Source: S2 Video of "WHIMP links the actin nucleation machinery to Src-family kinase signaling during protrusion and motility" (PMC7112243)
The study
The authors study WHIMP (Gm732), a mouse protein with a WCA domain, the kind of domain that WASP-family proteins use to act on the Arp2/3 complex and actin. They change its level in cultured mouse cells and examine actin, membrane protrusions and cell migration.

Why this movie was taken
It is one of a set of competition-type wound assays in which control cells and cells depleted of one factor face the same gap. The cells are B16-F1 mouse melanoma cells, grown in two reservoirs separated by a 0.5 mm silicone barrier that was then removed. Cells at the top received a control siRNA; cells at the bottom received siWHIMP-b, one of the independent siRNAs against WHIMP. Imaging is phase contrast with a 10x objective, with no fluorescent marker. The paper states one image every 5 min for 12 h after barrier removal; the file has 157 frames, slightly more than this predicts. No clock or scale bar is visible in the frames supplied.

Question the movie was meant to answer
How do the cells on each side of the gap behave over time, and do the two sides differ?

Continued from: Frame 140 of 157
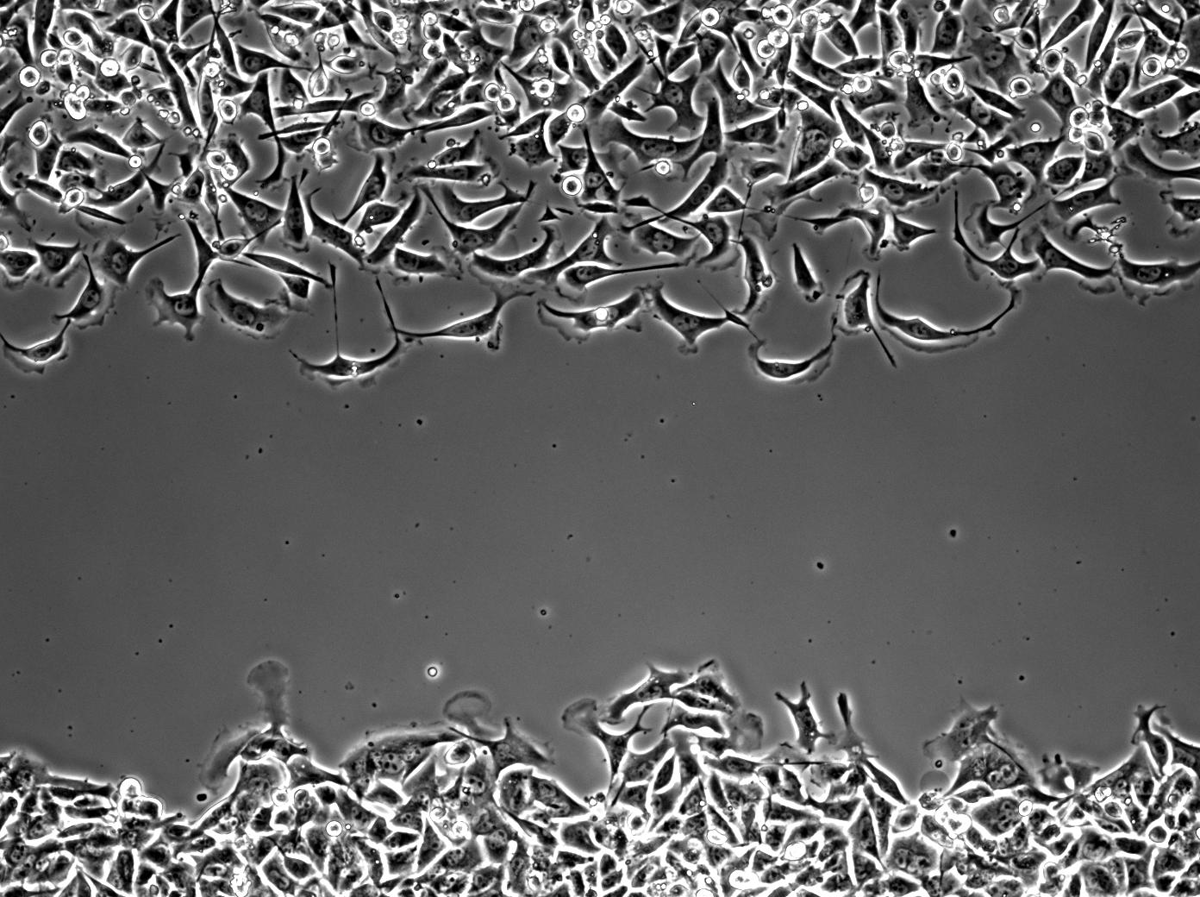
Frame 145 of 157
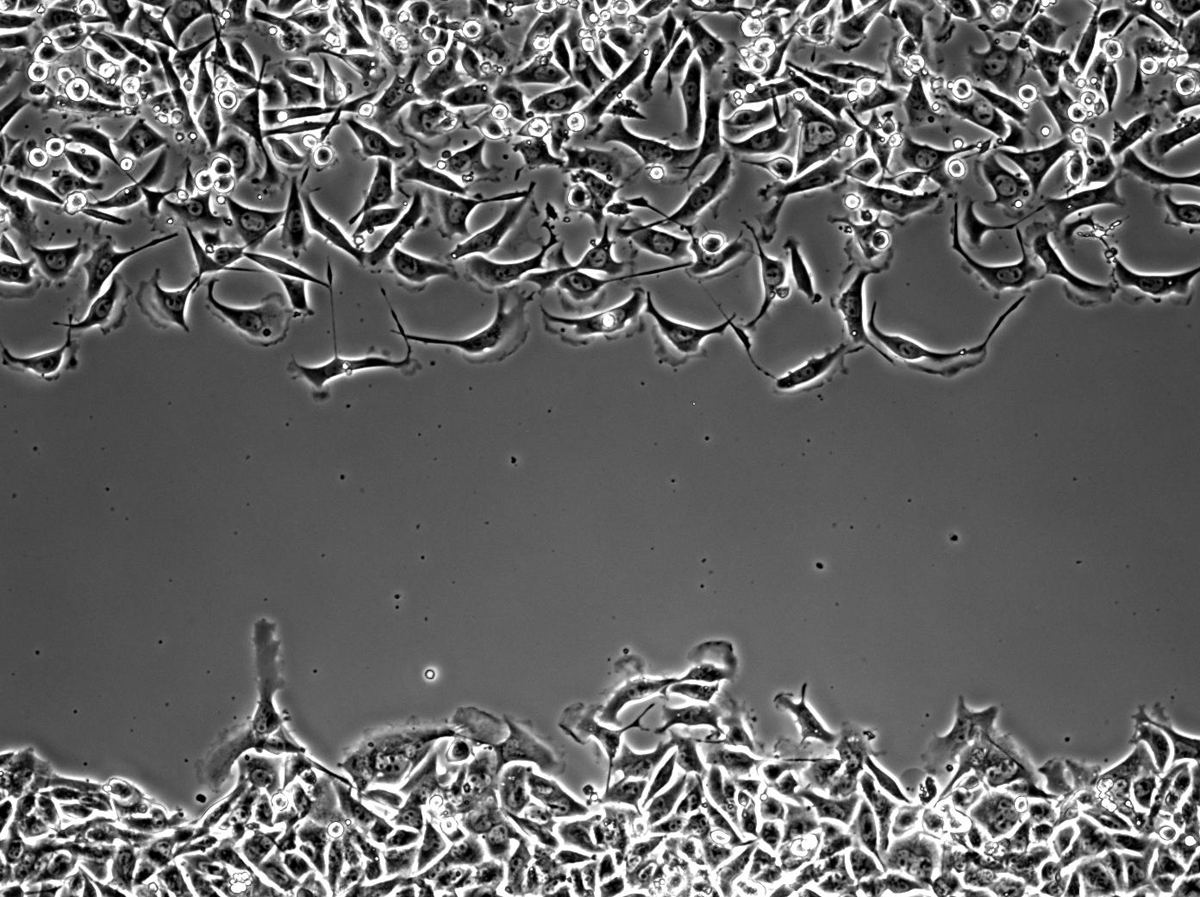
The siWHIMP-b flank cell now starts to follow its protrusion. Its pale lamella lengthens another 30–35 µm as a narrow strap, while the dense body slides roughly 20 µm into the neck, its tail still rooted on the sheet beside a crescent-shaped neighbour. Traction has therefore begun to pull the body forward after a delay, so protrusion and translocation are not wholly uncoupled. Other siWHIMP-b protrusions remain brief: a slender edge cell recoils within the first 10–15 minutes, probably by contraction, and side lamellae on the central projection collapse before a rounded one opens at its tip. The formerly isolated cell has reached a neighbour at the sheet edge and stays joined to it.

Among control cells, a narrow-footed crescent quickly opens a broad lamella and shifts its body along the front, gaining only 5–10 µm gapward. The broad leading crescent instead draws in its curved arms and straightens diagonally, its rear still tethered by a thin strand, with only modest forward gain. The two-armed crescent narrows its front to one foot. Control leaders thus spend much of these 25 minutes repolarizing too.

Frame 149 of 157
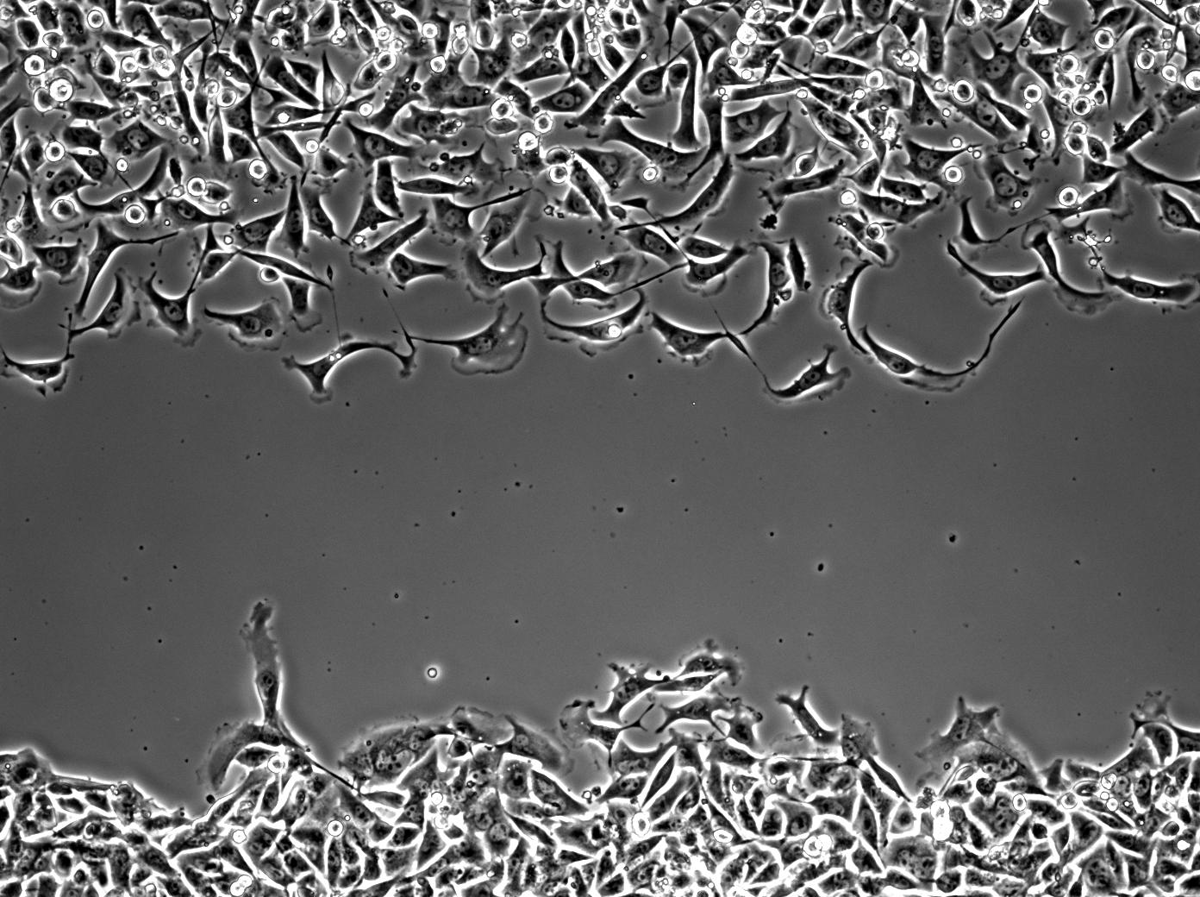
The siWHIMP-b flank cell now moves its body, not just its lamella, though its tail still holds it to the sheet. Over 20 minutes its nucleus and dense cytoplasm travel roughly 25 µm up the strap and its tail thins toward the sheet, while the tip gains only about 15 µm and narrows. The tip adhesions evidently hold enough for contraction to draw the body up, so these cells can complete a late migration step. The central siWHIMP-b projection again loses its rounded tip lamella, and its cells contract into spiky shapes without gain.

Among control cells, the tethered crescent that had shifted along the front swings its lamellipodium gapward, leaving retracting prongs at its side and gaining little ground. The diagonal leader fans open at one end, whereas the two-armed crescent stays pinned by unbroken strands, its edge bowed back between two feet. Control advance is therefore modest here, and the contrast between sides lies in frequency rather than in ability.

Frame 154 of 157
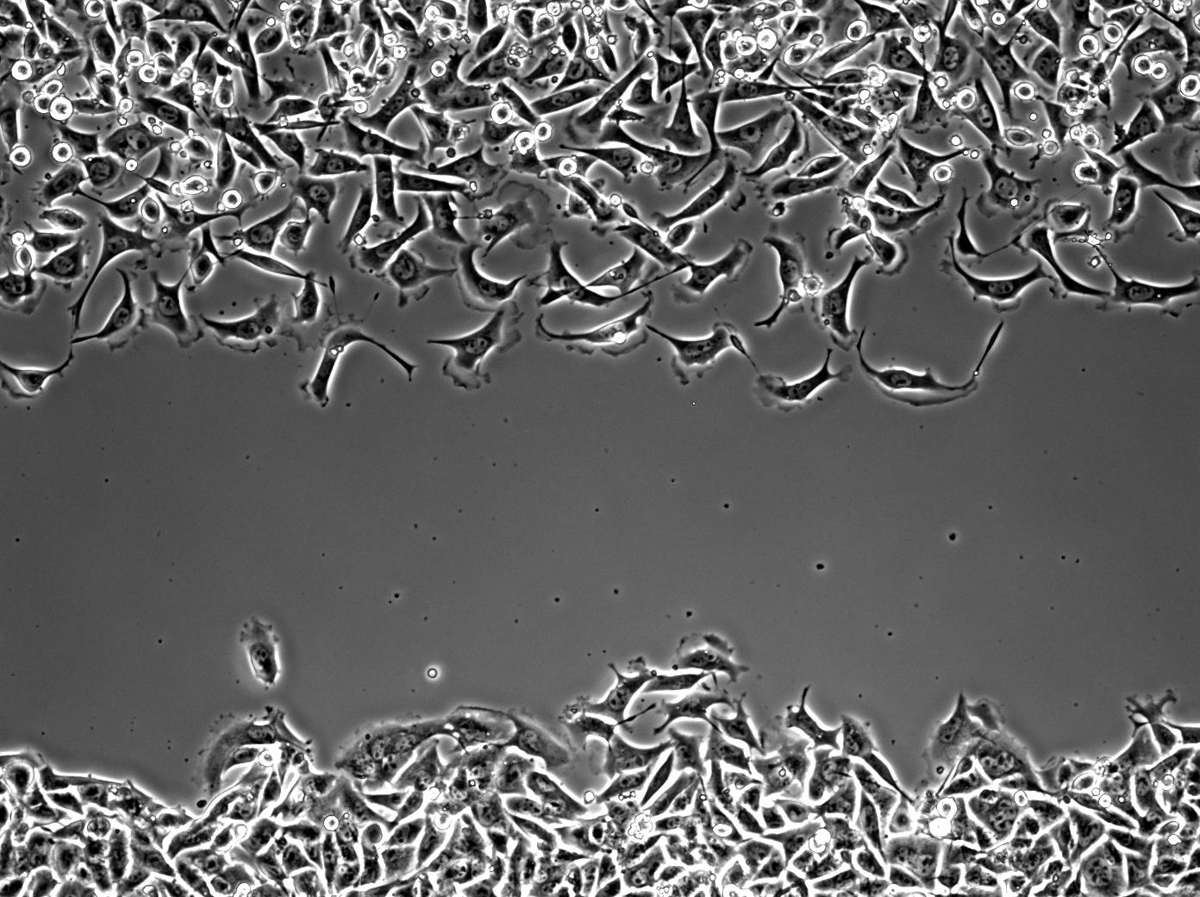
The siWHIMP-b flank cell completes its migration cycle by breaking free of the sheet. Over these 25 minutes its nucleus moves another 20 µm or so outward while its tail thins to a thread, which is gone within the last 5 minutes. Its tip also draws back about 15 µm in a single 5-minute step just before the tail disappears, leaving a compact oval cell. Myosin contraction has therefore probably outrun protrusion at both ends, so release brings no immediate leading-edge gain. The central siWHIMP-b projection only rounds its tip lamella and gains 10 µm or less.

Among control cells, the tethered leader shortens and straightens its curved rear arm while widening a lamella gapward, gaining 5–10 µm. The diagonal leader turns its fan from the side toward the gap. The two-armed crescent withdraws a side prong and swings abruptly into a narrow forward column, with little net gain. Depleted cells can thus release their rears too, which makes an absolute adhesion-release defect unlikely.

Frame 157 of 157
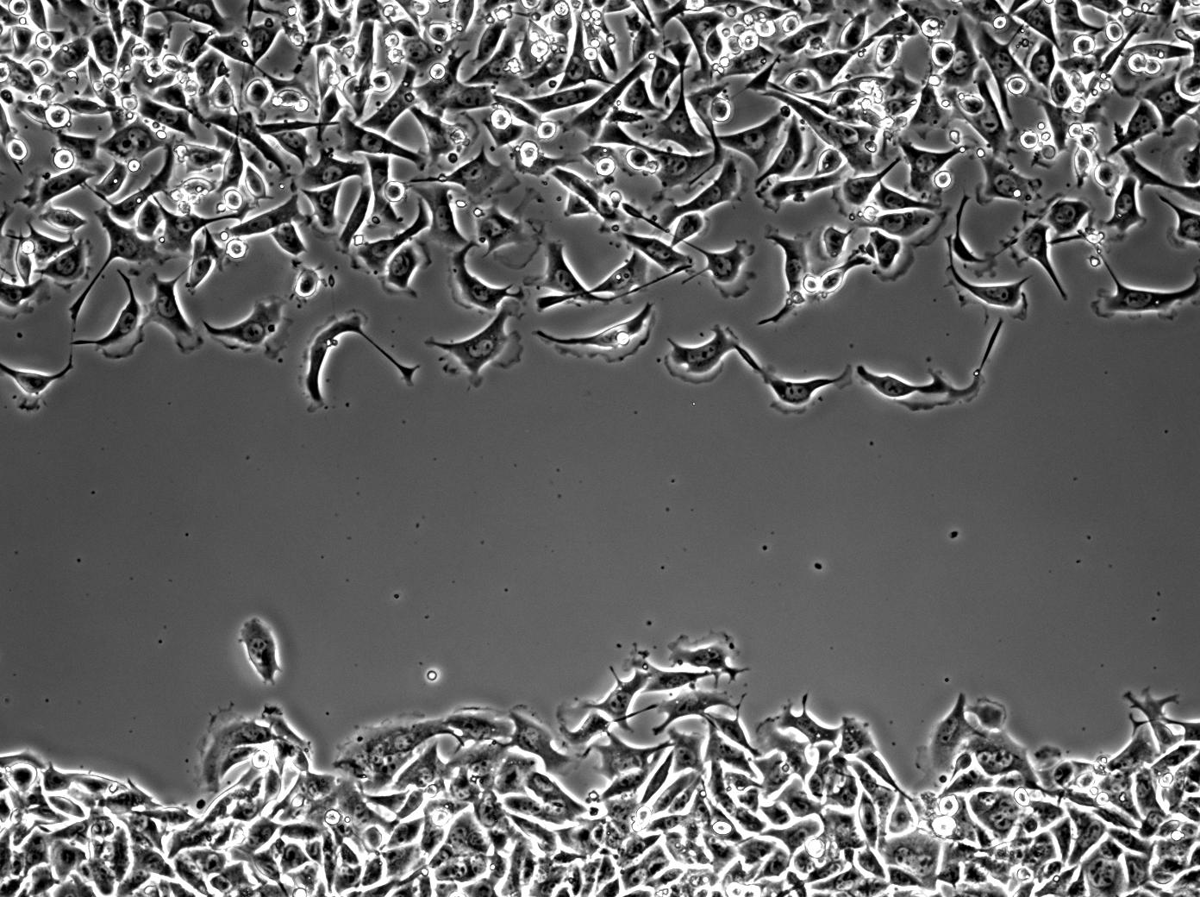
At the end of the movie, both populations are still remodelling but gain almost no ground in these 15 minutes. Among control cells, the tethered leader draws in its long curved arm within the last 5 minutes while its opposite strand holds, as expected if one set of adhesions yields to contraction before the other. The diagonal leader's gapward fan breaks into prongs and largely withdraws, and a small cell behind the front contracts into a rounded, phase-bright form.

The freed siWHIMP-b cell trims its ragged lamella and stays in place as a smooth oval, so detachment has not yet led to renewed travel. The central projection hardly changes, and a lamella on a nearby bulge withdraws.

After about 13 hours the gap remains open. Taking it as 0.5 mm at the start, the control front has advanced about 185 µm (150–215 µm along most of it) and the siWHIMP-b margin about 65 µm (mostly 35–120 µm), farthest at scattered projections but nearly everywhere by some amount. The control front kept near 14 µm per hour, whereas the depleted margin rose from about 3.5 in the first nine hours to about 8 in the last four, so much of the deficit was built early. Both can protrude, contract and release their rears, so WHIMP loss probably lowers how often these steps combine into lasting travel; starting density and the use of one siRNA here limit that conclusion.

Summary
Times assume 5-min intervals, and distances take the starting gap as 0.5 mm. B16-F1 cells cross a gap by repeating a cycle: the front spreads a lamellipodium, probably by Arp2/3-branched actin assembly, adhesions grip, contraction draws the body forward and the rear lets go. Both margins start straight. By about 1.7 h control cells have flattened and extended lamellipodia while the siWHIMP-b margin mostly holds its line. From about 3.3 h control cells leave as separate, crescent-shaped migrants; leaders stall, turn, sometimes reverse and are replaced, so the front keeps a steady 14 µm/h or so: about 90 µm at 6.6 h, 130 µm at 9 h and 185 µm (150–215 µm along most of it) at 13 h. The siWHIMP-b cells creep as a cohesive sheet. One spreads a lasting thin lamella from about 4 h, and from about 6 h others throw out conspicuous fans that often collapse. Their margin gains only about 20 µm by 6.6 h and 30 µm by 9 h, then speeds up from roughly 3.5 to 8 µm/h and reaches about 65 µm (mostly 35–120 µm; the farthest points about 130–140 µm). Two margin cells break free, near 9.3 h and 12.7 h, without sustained outward travel afterwards. The gap stays open.

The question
The two sides differ: control cells advance along their whole front, whereas siWHIMP-b cells gain about a third as much, unevenly. The deficit is about four-fold at 6.6 h and shrinks to under three-fold by 13 h as the depleted margin speeds up, so it is as much a delayed start as a slow pace. Frame 21 shows the early lag, frames 80 and 109 the widening difference, frame 140 the late catching-up in rate and frame 157 the outcome. Depleted cells still protrude, contract, divide and release their rears, so they appear to combine these steps into lasting travel less often. The companion assay with a second siRNA, siWHIMP-a, also shows the depleted side lagging (about 25 against 145 µm at 9 h), although there that side starts sparse rather than packed, which makes crowding a less likely sole cause. The movie therefore answers the behavioural question clearly but the causal one only partly: it shows neither actin nor knockdown level, uses one siRNA in one field, and starts with unequal packing. Reduced WHIMP-dependent actin assembly fits, but was not observed.

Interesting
First, siWHIMP-b cells stay joined as a sheet while control cells scatter. WHIMP might influence cohesion, or crowding might create the difference. In the siWHIMP-a movie the sparser depleted cells do scatter, which favours crowding. Density-matched plating, siRNA-resistant rescue and cadherin staining would test it.

Second, the two freed siWHIMP-b cells stall: one stays within about 10 µm for an hour and rejoins the sheet about 2 h after release, and the other is an oval for the last 15 min. Poor outward polarity, weak protrusion or slow adhesion turnover could each explain this. Confidence is low, because a freed siWHIMP-a cell in the companion movie travels about 70 µm outward in 80 min, so stalling is not obligatory after depletion. Tracking many sparse single cells with actin and paxillin reporters would separate these.

Third, control crescents travel broadside on stretched rear strands that sometimes snap and recoil, followed by renewed travel in some cells, and by turning or even sliding back in others. Rear release may therefore pace these cells and help steer them. The strands and recoil are clear, their control role is a guess. Laser-cutting strands, or mildly inhibiting myosin II while imaging adhesions, would test it.

